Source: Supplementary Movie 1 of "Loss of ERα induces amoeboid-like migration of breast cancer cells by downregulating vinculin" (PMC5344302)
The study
The authors ask how oestrogen receptor alpha (ERα) and the focal adhesion protein vinculin affect the movement and spread of human breast cancer cells, using cultured cells, mouse xenografts and patient tissue.

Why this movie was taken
It is one of a set of example movies used to sort MCF-7 breast cancer cells in a 3D matrix into behaviour classes, mainly by the size of their protrusions (under 2 µm or not) and how long these last (under 2 min or not). The cells compared were control, ERα-deleted (Cas9-ERα), and Cas9-ERα treated with the matrix metalloproteinase inhibitor GM6001; which of these is shown here is not stated. Cells were embedded in Matrigel overnight, with Matrigel containing 10% serum placed to the right of the observation point as chemoattractant. Single panel, label-free phase holographic imaging (HoloMonitor M4, 40× objective): no fluorescent marker, grey level comes from the phase signal. The methods give one image every 2 min, within recordings of 4 h; no clock is printed. The printed scale bar spans 44.3 µm.

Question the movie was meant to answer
How do the shape, edge and position of an MCF-7 cell in 3D matrix behave over time, and what protrusions, if any, does it make?

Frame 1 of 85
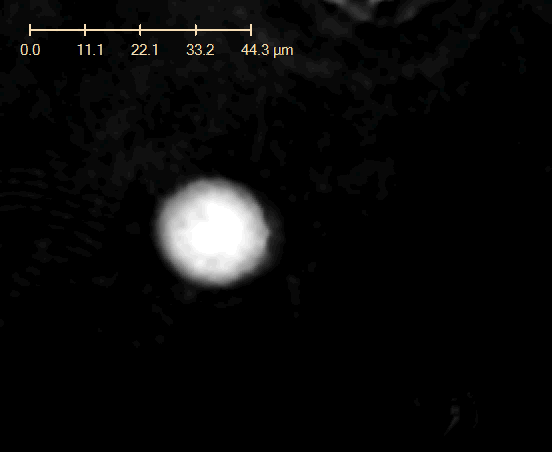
A single MCF-7 cell, a luminal breast cancer cell that normally expresses ERα, sits isolated in Matrigel, a laminin- and collagen IV-rich basement membrane gel. To move here, a cell must either push out actin-driven protrusions, grip the matrix through integrin adhesions where vinculin couples to actin, and often cut a path with metalloproteinases, or use cortical actomyosin pressure to make blebs and squeeze through. The experiment asks how ERα shifts that balance, read from protrusion size and lifetime and from any movement toward serum; which condition this cell belongs to is not stated.

At the start the cell is rounded and about 22 µm across, with no elongated body or long process, as expected if cortical tension dominates and matrix grip is weak or evenly spread. Phase delay is highest through the middle, where the cell is thickest and the nucleus probably lies, though the signal saturates there and hides internal detail. The only asymmetry is on the side facing the serum: a tiny point, about 1 µm, with a faint, thin rim beyond it roughly 2 µm wide. This could be a small bleb or an early thin protrusion, or a defocused edge. One frame cannot show its lifetime or whether the cell is polarised.

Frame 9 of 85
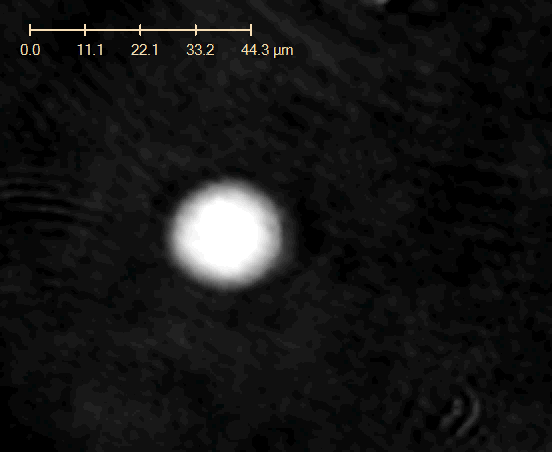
The cell keeps its rounded shape while its whole body ends about 2.5 µm nearer the serum after roughly 16 min, if each frame is one 2-min image. It does not advance steadily: it jumps about 1.5 µm forward in one interval, slips about 1 µm back in the next, and goes on zigzagging. Both edges shift together and the width stays near 22 to 23 µm, so the cell is displaced rather than stretched. Steps of about 1 µm that partly reverse fit stage or gel jitter plus slow drift at least as well as migration; in another round cell of this movie set, a neighbouring cell jitters in step with it. Slow amoeboid slippage under cortical actomyosin pressure is possible but unproven, and no anchored process provides traction.

The sharp point on the serum-facing edge was short-lived: it had blunted by the next frame, and only low points, shoulders or a notch appeared there later. The thin rim beyond it keeps varying between about 1 and 3 µm, which would fit low blebs or ruffles but also focus changes. No lasting protrusion has formed.

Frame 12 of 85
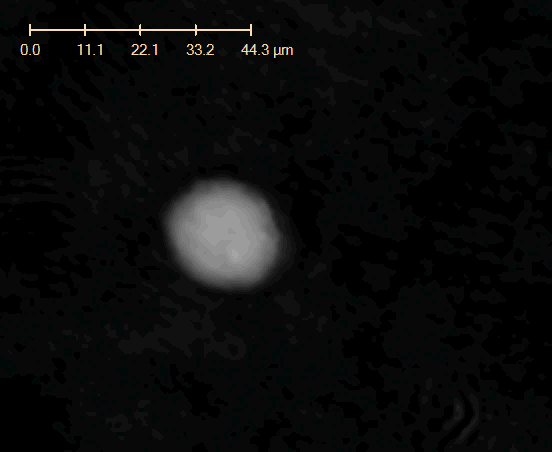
The cell makes no further net advance and changes shape slightly on the spot: its body slips back by up to about 1 µm, no more than its usual image-to-image wobble. The outline loses some roundness, with a flatter flank above the serum-facing edge and a slight oblique elongation. Uneven cortical actomyosin tension could produce this, as could the cell turning slightly in its gel pocket.

A small point, about 1 µm, again forms on the serum-facing side, then blunts to a low shoulder by the next image. Its return may mean repeated weak pushing there, by a bleb or a brief actin-driven tip. It stays below the 2 µm cutoff, and sampling is too coarse to time it against 2 min.

The cell has not thinned: cell and background dim together, so the display range changed. Without saturation, a broad thick centre and one small denser spot appear, possibly a nucleolus or a dense granule.

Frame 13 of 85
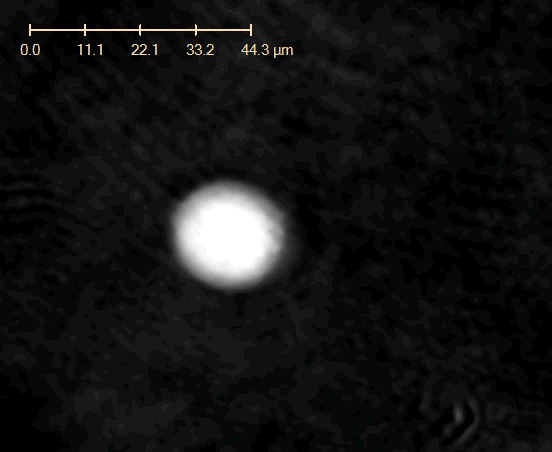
The cell stays where it was: its body lies only about 0.6 µm nearer the serum than one image earlier, less than its usual step of about 1 µm between images. It keeps its width near 23 µm and moves as a unit, with no leading process pulling it. Such a small shift needs no cellular force; stage or gel jitter is enough to explain it, and cortical tension nudging the cell in its pocket is only a possibility.

The outline is rounder and the flattened flank has largely filled out, so that deformation was brief. On the serum-facing edge, the single point gives way to two low shoulders around a shallow patch of lower phase delay, probably two small blebs or ruffles with a thinner fold between them. Each stands out by about 1 µm or less, under the 2 µm cutoff. The centre saturates again because of display scaling, so its brightening does not show thickening.

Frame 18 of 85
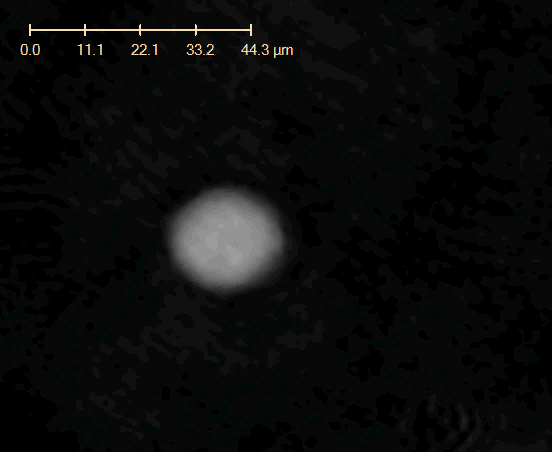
The cell stays rounded and essentially in place, while the serum-facing part of its cortex keeps changing shape. Its body ends less than about 1 µm further back and about 1 µm to one side, with its width still near 23 µm. That is no larger than the wobble between images, so it is not migration.

The paired shoulders merge into a low, crescent-like lip, and the flank beside it flattens obliquely, leaving a small corner. By now the outline is fuller, with one blunt tip. Each bulge stands out by about 1 µm or less. Recurrent activity on this side suggests a locally weaker or more dynamic cortex, possibly producing small blebs or actin ruffles that are soon pulled back. Slight rotation of an uneven surface could look similar.

Without saturation, a few dense spots show inside, perhaps nucleoli or granules, but they cannot be tracked reliably enough to test for rotation.

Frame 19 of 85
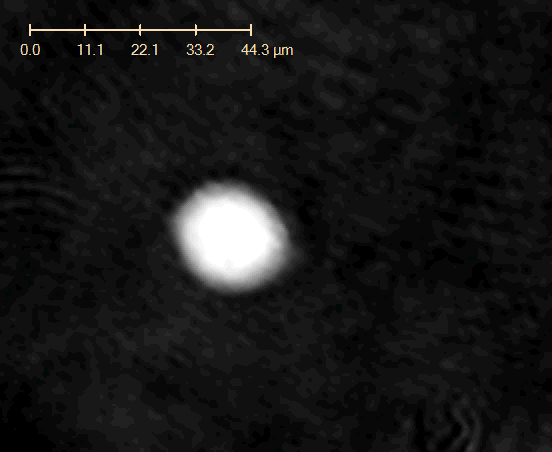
The cell stays rounded and in place while its outline deforms again, now at two sites. On the serum-facing side the flank flattens obliquely and ends in a low corner, with a faint wedge reaching only about 1 to 1.3 µm beyond the smooth outline of the cell. Its low phase delay means it is thin, which would fit a small ruffle or lamella-like tip, or the out-of-focus side of a bleb. The brighter display scaling makes faint edges easier to see, so its growth is uncertain. Measured this way it lies below the 2 µm cutoff, although blur makes it look longer.

A small step also appears on the edge facing away from the serum, probably a shallow fold or low bleb. If real, edge changes are not confined to the serum-facing side, and tension may fluctuate around the whole cortex. The body shifts by about 1 µm, within its usual wobble, so the wedge has not pulled the cell forward.

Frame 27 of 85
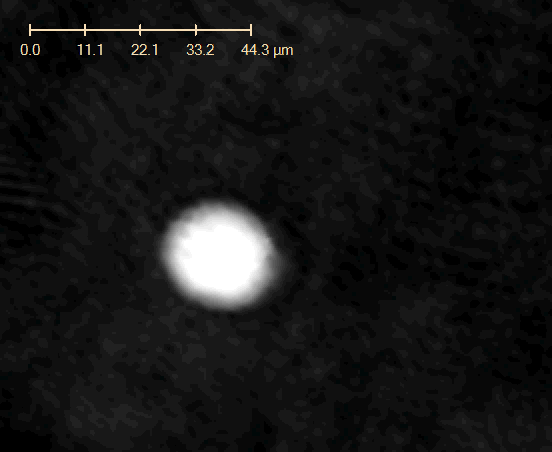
The cell stays rounded, about 22 to 23 µm across, and probably does not migrate. It sits almost in place for most of the interval, then its whole body jumps about 4 µm sideways and slightly away from the serum in the last imaging step, without stretching, trailing a tail or extending a process. A disturbance pattern that had been drifting toward the edge of the field leaves view at the same step and in the same direction. This fits a stage or gel shift, the likeliest cause, without proving it; one slip in the gel pocket is not excluded.

The edge activity is on the serum side. The earlier thin wedge is largely gone by the next image, so it was not a lasting protrusion. The margin then flattens, folds into a notch and forms a tip of about 1 µm or less. The faint skirt beyond it is only about 1 µm wider than the blur around the rest of the cell and is always on this side, so it may be optical rather than a ruffle. Weak blebbing or ruffling could explain the softer changes, as would slight rotation or defocus. The step on the opposite edge is inconsistent.

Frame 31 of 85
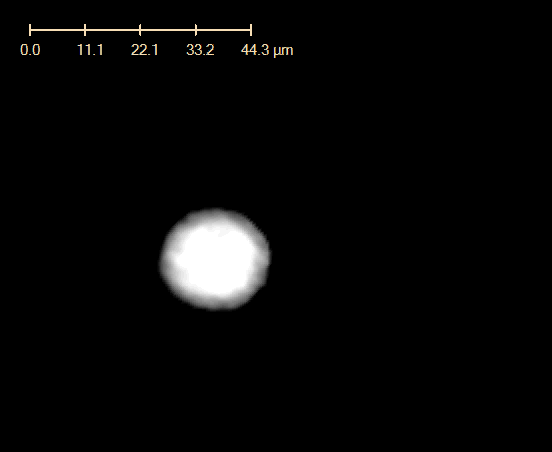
The cell stays rounded and makes no net progress toward serum, while its outline passes through brief, uneven deformations. It lengthens slightly along the serum axis (about 24 by 21 µm), then becomes an oblique oval with a flattened flank on the serum-facing side, and is nearly round again by the last image. Fluctuating actomyosin tension could explain this quick recovery, as could slight rotation of an uneven cell. The body swings by about 2 µm between images but ends only about 1 µm from where it began, so neither movement nor elongation reflects sustained traction.

The faint serum-facing skirt recurs in successive images, with a soft point of about 1 µm beyond the smooth outline. Because ordinary edge blur is itself nearly 2 µm wide around this cell, the skirt does not establish a ruffle or bleb margin, and its lifetime cannot be used to classify the cell. Its absence in the last image is not proof of retraction, because stronger display clipping hides thin regions and makes the cell look smaller.

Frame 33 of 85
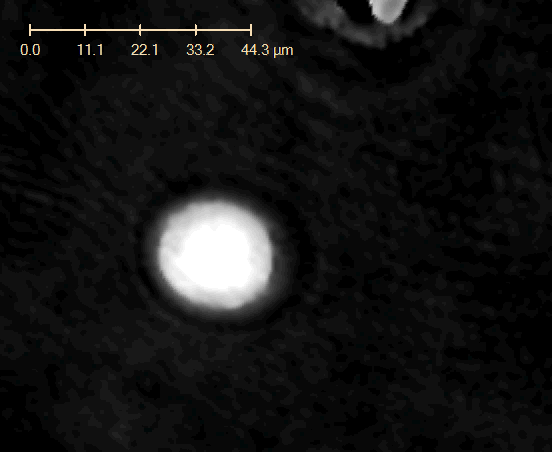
The cell holds its rounded form and station, about 22 to 23 µm across, while its cortex makes only small, reversible changes. The serum-facing side is flattened in the intermediate image, with a tiny point at one end, and by now has bowed out again, leaving at most a low shoulder and a slight flattening on the opposite flank. Brief variation in actomyosin tension would explain this, as would slight rotation. No protrusion over 2 µm has formed, and the body's shift of about 1 µm is within its usual wobble.

A soft halo now surrounds the whole cell, broadest on the serum side. This favours defocus or reconstruction blur over a local ruffle.

A dense body ringed by a halo enters the field nearby, probably debris or another cell out of focus. The cell does not move with it, so it cannot serve as a landmark for the gel around the cell.

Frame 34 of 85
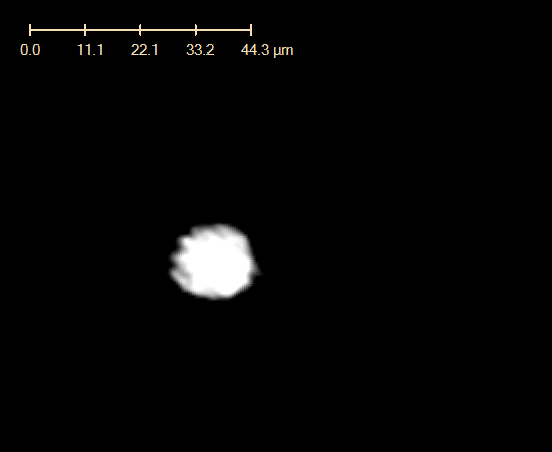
The cell most likely stays in place at its usual size, although it looks abruptly smaller, at about 16 by 15 µm instead of 22 to 23 µm. A true change on that scale would mean losing more than half its volume in one imaging interval, too fast for ordinary contraction or apoptotic shrinkage. The background and the nearby dense body vanish at the same step, so stronger display clipping has probably hidden the thinner periphery. The centre moves by only about 1.5 µm, within its usual wobble.

Several teeth, about 1 to 2 µm, now scallop the side away from the serum, and a faint tip of similar size points toward it. Both lie inside the previous outline, so they need not be new protrusions. They may trace uneven thickness from cortical folds or low blebs, or come from phase-reconstruction error. Real blebbing during shrinkage would need to persist once the periphery is visible again.

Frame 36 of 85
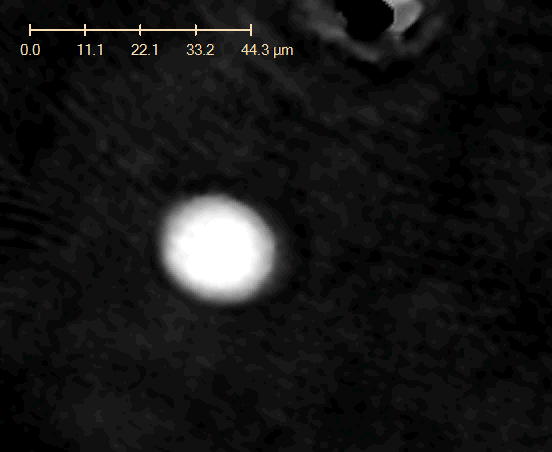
The cell has kept its volume and rounded form: it is again about 22 to 23 µm across, with a smooth margin whose phase delay falls off gradually, as expected for an intact rounded cell. The thin periphery and the neighbouring dense body reappear together, which supports display clipping, not shrinkage or apoptosis, as the cause of the small outline.

The teeth on the side away from the serum had already gone one image earlier, while the clipping was still strong, leaving only a faint shelf about 1 µm deep on one flank. Clipping alone therefore does not explain them. They were either shallow cortical folds or blebs smoothed within one imaging interval, probably by actomyosin tension, or a one-image phase-reconstruction error. Either way, they did not become lasting blebs. The serum-facing tip also blunts, and a diffuse halo there cannot be told from defocus. The body's roughly 2 to 3 µm apparent shift, mainly across the serum axis, is within its usual wobble and the change in clipping, so migration is not supported.

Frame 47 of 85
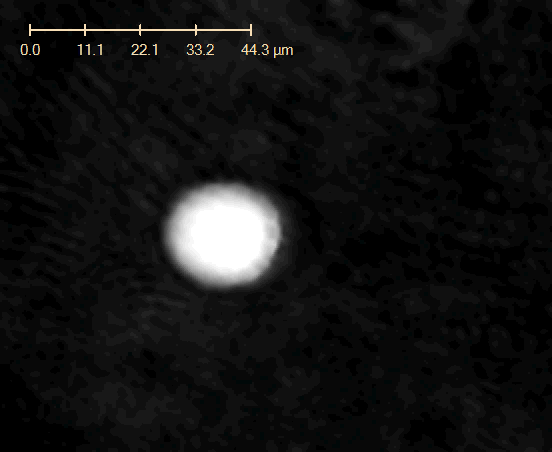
The cell stays rounded and compact, about 24 by 21 µm, while its whole body creeps back about 3 µm, mostly across the serum axis and mainly in the second half, gaining only about 1 µm toward serum. This creep undoes the earlier sudden 4 µm jump: the cell is again within about 1 µm of where it lay before that jump. A cell that migrated would not be expected to return like this without extending a process, so relaxation of a gel or stage shift is the likelier cause. The neighbouring dense body moves the same way but much faster, so simple stage drift does not explain both; local gel flow or slow amoeboid slippage remains possible.

The serum-facing edge remains the most changeable part. A shallow notch and low tip develop there from a nearly smooth margin, broaden into a lip with a lower corner, and end as a shoulder holding a narrow patch of lower phase delay. Each stands out by about 1 µm or less, below the 2 µm cutoff. Small blebs or ruffles pulled back by actomyosin could explain the relief, as could one cortical fold, rotation or reconstruction error at a steep edge.

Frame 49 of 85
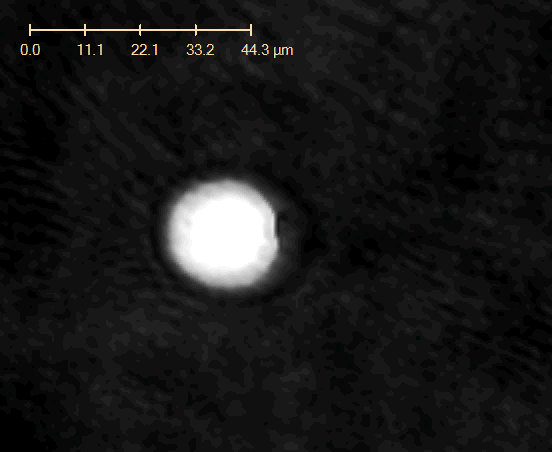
The cell goes from a slightly flattened oval, about 24 by 21 µm, to a rounder body of about 24 by 22.5 µm. Its centre ends within 0.5 µm of where it started, so the slow creep has paused. Evening out of cortical actomyosin tension could explain the rounding, although part of the change is a softer, wider edge, as a focus change would give.

The serum-facing margin changes again. The low lip and its patch of lower phase delay persist in the intermediate image, then give way to a flat facet about 4 to 5 µm long with a small corner below. The facet is straight, ends abruptly and carries a narrow slit darker than the gel. Cytoplasm should not look emptier than Matrigel, so a phase-reconstruction error at a steep edge explains it better than the cortex pulling in. Faint signal extends several micrometres beyond it, probably blur, though a thin ruffle is not excluded. No clear protrusion over 2 µm has formed.

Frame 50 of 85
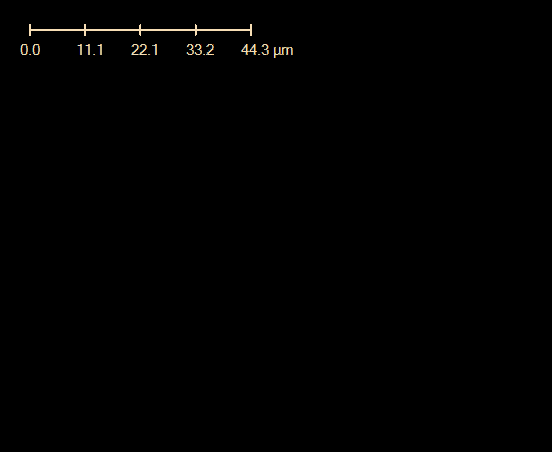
The cell's state is unknown at this time point, because the image holds no phase signal at all, even when strongly brightened. The cell has almost certainly not lysed or left. Either would leave the gel's faint background texture, and lysis would probably leave remnants too, yet cell and background vanish together in one step while only the scale bar remains. A failed phase reconstruction, or a display range set far too high, explains this better than any cellular process.

The gap matters for reading the cortex. The flat facet on the serum-facing side cannot be followed here, so its lifetime is open. If each frame is one 2-min image, the next usable comparison spans at least 4 min, and a bleb or ruffle lasting under 2 min could form and be pulled back unseen. No movement, shrinkage or protrusion can be inferred from this step.

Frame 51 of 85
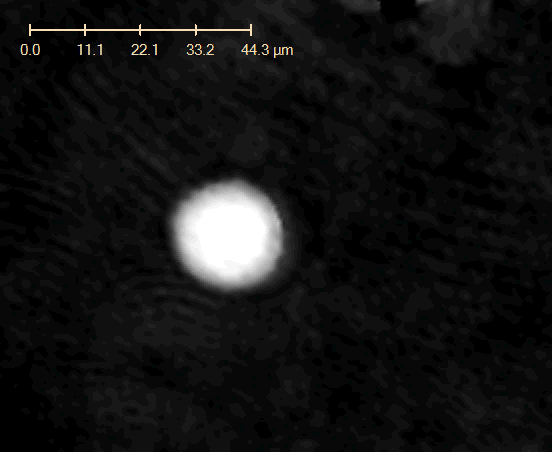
The cell is intact and still rounded, about 23 by 22 µm and little changed from before the blank image, and the gel's background texture returns with it. That confirms the signal loss was an imaging failure, not lysis or departure. The smooth fall in phase delay toward most of its margin fits a cortex under fairly even actomyosin tension. No long process is visible, which says nothing about how firmly the cell is attached.

The serum-facing edge remains the least regular part. It carries a slightly flattened stretch of about 6 µm with a small corner below, fine serrations above and a narrow patch of lower phase delay just inside. The straight facet and dark slit seen before the gap are gone, which fits a reconstruction error better than a lasting cortical fold, though a fold could have smoothed unseen. The serrations, well under 1 µm, could be the same kind of error. A very faint halo reaches roughly 3 µm beyond, but its diffuse outer limit fits blur as well as a thin ruffle, so no protrusion over 2 µm is established.

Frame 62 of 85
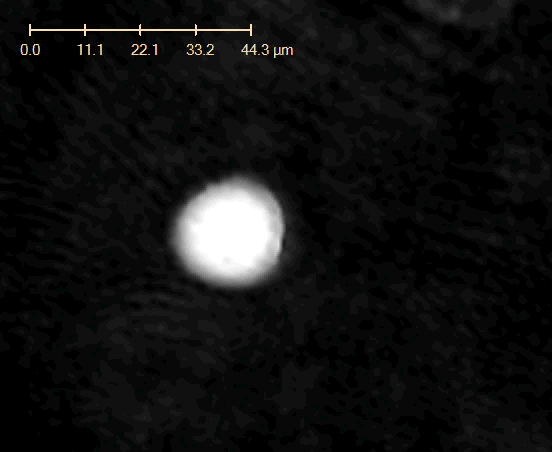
The cell still generates no net movement. After about 22 min, if each frame is one 2-min image, its centre lies within about 0.7 µm of where it began. Partway through it sits about 2 µm away, then returns within one imaging interval. It recoils as a unit with no process or tail, so a gel or stage shift explains this better than traction on the matrix.

The cell becomes a slight oval, about 23.5 by 22 µm, with a blunt corner of 1 µm or less facing serum. That corner gives way to a shallow notch, and the margin rounds up and nearly smooths. One image before the end the cell tapers briefly away from serum, like an egg, with a straight facet about 5 µm long on the serum side; it is rounder again by now, with a low lip and a small step below it. The soft corner and the taper could be brief unevenness in actomyosin tension, or a tilt of the cell. The straight facet and sharp notch are more likely reconstruction error. The faint halo beyond is still too diffuse to count as a protrusion over 2 µm.

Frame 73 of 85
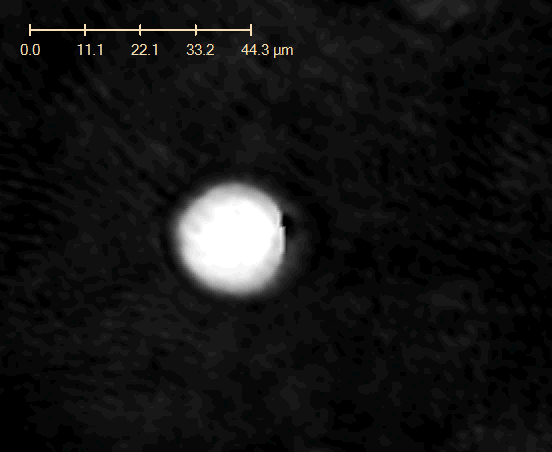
The cell remains rounded and still gains no ground toward serum: its body wobbles by 1 to 2 µm and ends only about 1 µm away, almost all across the serum axis. A cell held by balanced adhesions and one with little grip would both look this still, so the stillness does not reveal its traction. It is slowly becoming rounder and slightly wider, about 24 by 22.5 µm on average, mainly by gaining width across its short axis. More even cortical tension could do this, as could slow rotation of an oval cell or a focus change.

The serum-facing margin flattens into a facet about 6 µm long with a dark slit, bows out to a blunt corner, then becomes nearly smooth with a low shoulder. It now shows an abrupt straight step, about 5 µm long but standing out by 1 µm or less, beside a pit darker than the surrounding gel. Cytoplasm should delay phase more than Matrigel, so the pit is more likely a phase-reconstruction error at a steep edge than a cortical fold. Only the softer bulges remain plausible blebs or ruffles, and the diffuse halo beyond still establishes no protrusion over 2 µm.

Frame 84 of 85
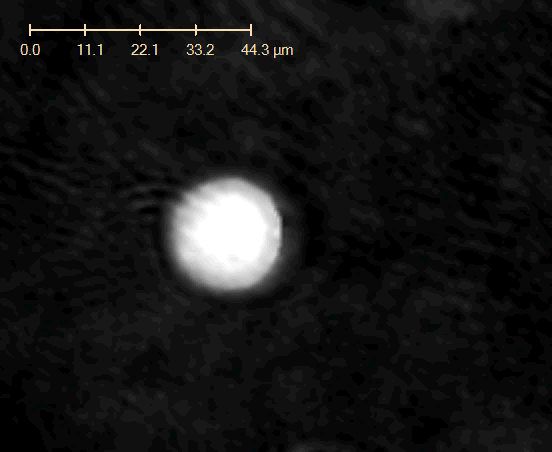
The cell remains a stationary body with no elongation or anchored process, and it has become nearly circular, about 24 by 23 µm: its long axis is now only about 4% longer than its short one, against roughly 10% early on. More even cortical tension would explain this slow rounding, though rotation or focus could contribute. The body wobbles by up to about 2 µm and ends roughly 1.3 µm away, slightly farther from serum, so nothing suggests chemotaxis over this interval of about 22 min. Firm, balanced adhesion and weak grip both remain possible.

The straight step and dark pit vanish in the next image, which fits reconstruction error but does not exclude a brief fold. The serum-facing edge then shows a nub of about 1 µm, nearly smooths, and flattens into a perfectly straight facet that grows to about 7.5 µm, with another dark slit, in the image before this one; a shorter flattening is left now. The facet is probably the same reconstruction error. The softer changes could be small blebs or ruffles, but none clearly exceeds 2 µm.

Fine spikes now seem to cross the flank away from serum, but their parallel stripes continue through the gel, so they are interference fringes rather than filopodia.

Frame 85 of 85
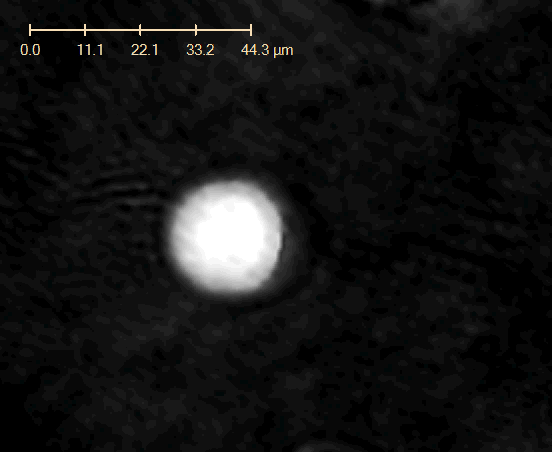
The cell ends the movie as it has spent most of it, rounded and effectively stationary, its centre shifting by only about 0.5 µm, within its usual wobble. Its outline is now almost a perfect circle about 24 µm across. The apparent spikes on the flank away from serum have gone and that margin is nearly smooth, while parallel stripes persist in the gel beside it. This supports interference rather than filopodia pulled back within one interval.

The serum-facing margin is gently curved, with a thin dark slit along part of it and a slight flattening below. The slit could be a shallow fold, but reconstruction error at a steep edge is more likely. The faint halo beyond remains too diffuse to call a ruffle.

Across the movie, the cell probably kept an evenly tensed actomyosin cortex and made at most bulges of about 1 µm. It pulled itself nowhere, but that does not show weak grip: steady, balanced adhesion would hold a cell just as still. Two-minute sampling cannot time the bulges properly, and this behaviour alone does not reveal ERα status or GM6001 treatment.

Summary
An MCF-7 cell in Matrigel moves by pushing out actin-driven protrusions and pulling on integrin–vinculin adhesions, or by cortical actomyosin pressure and blebbing. This cell showed neither clearly. Taking one image per 2 min, it stayed rounded and about 22–24 µm across for some 168 min, probably because its cortex was evenly tensed. Nothing here reports its grip: firm, balanced adhesion or weak adhesion would both leave it in place. It slowly became rounder, its long axis exceeding its short one by about 11% early and 4% late.

Its body ended about 2.5 µm nearer serum by 16 min and finished only about 2.5–3 µm from its starting point. In between it wobbled by about 1 µm per image around a nearly fixed place. A 4 µm sideways jump at 52 min was undone by a 3 µm creep at about 70–92 min, without a leading process, so gel or stage movement probably explains both.

The serum-facing margin repeatedly formed low points, lips and facets that smoothed again. Some were possibly small blebs or ruffles; the sharp slits and straight facets, commonest in the second half, are more likely reconstruction errors. The apparent shrinkage at 66 min came mainly from display clipping, and the blank at 98 min was an imaging failure.

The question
The movie answers most of this. The cell stays round, with no sustained elongation, anchored process or convincing migration toward serum (frames 1, 19, 51, 85). No feature stands out from its smooth outline by more than about 1.1 µm, the largest being the faint wedge in frame 19, so all are below 2 µm. Measured the same way, cells labelled unstable lamellipodium, bleb and unstable pseudopod in this movie set reach about 3 µm or more. The faint skirts (frames 27–29) are only about 1 µm wider than ordinary edge blur. Small or no protrusions therefore fit best, and this cell behaves most like the one labelled “stable adhesion”. That match is an inference, since this movie's own label was not given. Lifetimes around 2 min cannot be measured at 2-min sampling. Frames 34 and 50 cannot be used to judge shape. ERα status and GM6001 treatment cannot be inferred.

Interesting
1. Edge changes recur mainly on the serum-facing side. The cortex there could be weaker or more dynamic, showing polarity without locomotion. Confidence is low: abrupt one-sided edges appear there in 14 images and never on the opposite side, the halo is always wider there, and the labelled “stable adhesion” cell has similar dark slits on its same side, so a fixed optical error is likely. Moving the serum source or rotating the dish, while imaging LifeAct and a membrane marker every few seconds, would separate these.

2. The cell neither spreads nor divides for nearly 3 h and becomes rounder. It could be firmly and evenly attached, weakly adherent, in late G2 or arrested in mitosis, or even non-viable with an intact outline. The persistent rounding is certain; the cause is not, and slow rotation or focus could add to the late change. Live DNA, cell-cycle and viability reporters would test this, along with active-integrin and vinculin imaging and traction measurement.

3. The whole body wobbles and returns without stretching. This is probably instrument or gel jitter, not cell force: each step tends to be reversed by the next, and in the labelled “stable adhesion” movie a cell and its neighbour wobble together. Confidence is moderate, as this field has no fixed landmark. Embedded beads would reveal drift and traction; blebbistatin should reduce the wobble only if myosin drives it.

